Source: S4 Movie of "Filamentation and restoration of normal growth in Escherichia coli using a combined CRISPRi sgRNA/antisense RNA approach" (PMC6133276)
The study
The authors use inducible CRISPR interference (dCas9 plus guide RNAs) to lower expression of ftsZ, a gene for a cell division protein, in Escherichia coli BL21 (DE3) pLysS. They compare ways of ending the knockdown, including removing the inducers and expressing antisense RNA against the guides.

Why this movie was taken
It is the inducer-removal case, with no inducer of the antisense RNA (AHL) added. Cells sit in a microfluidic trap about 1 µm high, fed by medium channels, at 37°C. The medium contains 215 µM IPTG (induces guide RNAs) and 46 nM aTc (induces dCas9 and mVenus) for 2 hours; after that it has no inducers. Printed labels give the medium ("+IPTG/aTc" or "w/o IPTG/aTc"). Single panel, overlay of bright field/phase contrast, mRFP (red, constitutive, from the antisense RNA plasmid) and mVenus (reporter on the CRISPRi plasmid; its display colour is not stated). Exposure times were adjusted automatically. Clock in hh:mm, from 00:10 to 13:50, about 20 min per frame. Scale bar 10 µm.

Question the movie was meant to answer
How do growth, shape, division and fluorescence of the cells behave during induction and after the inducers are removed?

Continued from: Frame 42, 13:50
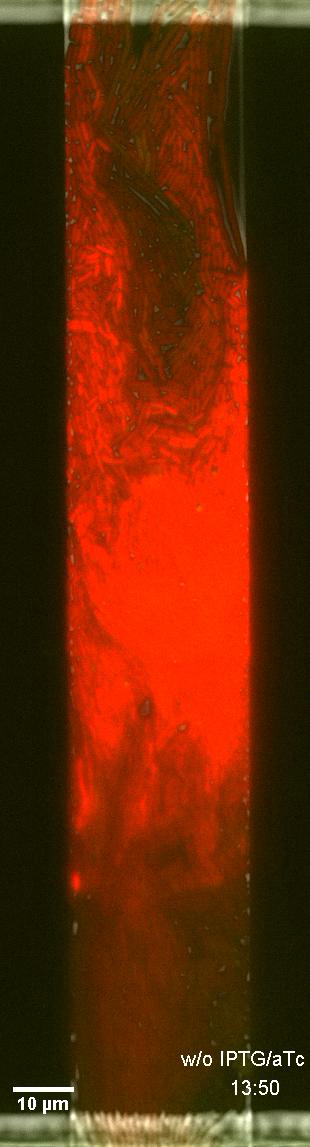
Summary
FtsZ forms the midcell ring that directs septation. aTc-induced dCas9 and IPTG-induced guides block *ftsZ* transcription, while separate wall machinery lets rods elongate. Five founder sites began with short cells (00:10). During induction mVenus appeared and three founders finished one last division (notched at 00:30–00:50), while another reached about 10 µm unconstricted (01:30). After withdrawal the cells kept growing into smooth filaments of roughly 20 µm at 03:50 and over 120 µm by 06:30, without clear constriction, while mVenus faded relative to mRFP. The long filaments were gone by 07:30. Thread-like remnants and specks left at 06:50 suggest that some burst; others were probably washed out.

One mVenus-rich cell grew slowly, taking more than two hours to double, and reached only about 28 µm by 06:50. It then doubled about hourly until it spanned the trap (09:50). A notch at 09:30 preceded the first free end at 10:10, and breaks ran along the filament by 10:30, over eight hours after withdrawal. FtsZ had probably returned to ring-forming levels as inherited repressor was diluted. Further cuts gave rods of about 5 µm by 12:50, and the growing population essentially filled the trap by 13:50, with some long cells persisting.

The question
The movie answers this partly. Growth continues through induction and after withdrawal, while division stops after one last round and cells become filaments (00:30–01:50, 03:50–06:30). Removing inducers does restore division, but only after about eight hours (10:10–10:50), and shorter rods follow by 12:50. mVenus rises during induction (00:30–02:10), then falls relative to mRFP as cells grow, with no general return.

The timing of recovery rests on essentially one surviving lineage, because other filaments were lost before dividing and some later cells may have entered from the channels. Automatic exposure prevents quantifying fluorescence. FtsZ and active repressor are not shown, and there is no antisense comparison within this movie.

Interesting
1. The slowest-growing, most mVenus-rich cell founded the recovery. Slow growth may have kept it short enough to avoid bursting or washout, so the trap could select late recoverers and lengthen the apparent delay. In the study's antisense movie (S3), too, the mVenus-bright cells stay short while a dimmer filament divides first. The growth difference is clear; the selection is a guess. High dCas9 levels can slow or kill *E. coli* with some guides (PMC5954155), one possible cause of the slow growth. Test: longer traps or agarose pads, tracking every founder.

2. Filament doubling time fell from about 65 minutes before 05:10 to about 40 minutes over 05:10–06:30. Uninduced cells in the study's S1 movie roughly double their area in 35–40 minutes, so relief from expression burden is plausible; confidence is moderate, since frame timing and partly hidden ends add error. Test: regular timestamps, plus cells expressing mVenus and dCas9 without an *ftsZ* guide.

3. At 13:50 mRFP saturates mid-trap but is dim in an upper pocket and the lower end. The uninduced colony in S1 is also patchy for mRFP, so the knockdown is not needed for such unevenness. Plasmid loss or copy-number variation, immigrant cells, stacking or physiological differences could explain it. The contrast is certain, its cause unknown. Plasmid loss would matter because it could also remove the antisense construct. Test: fixed exposure, a chromosomal reference reporter, and plating for plasmid retention.

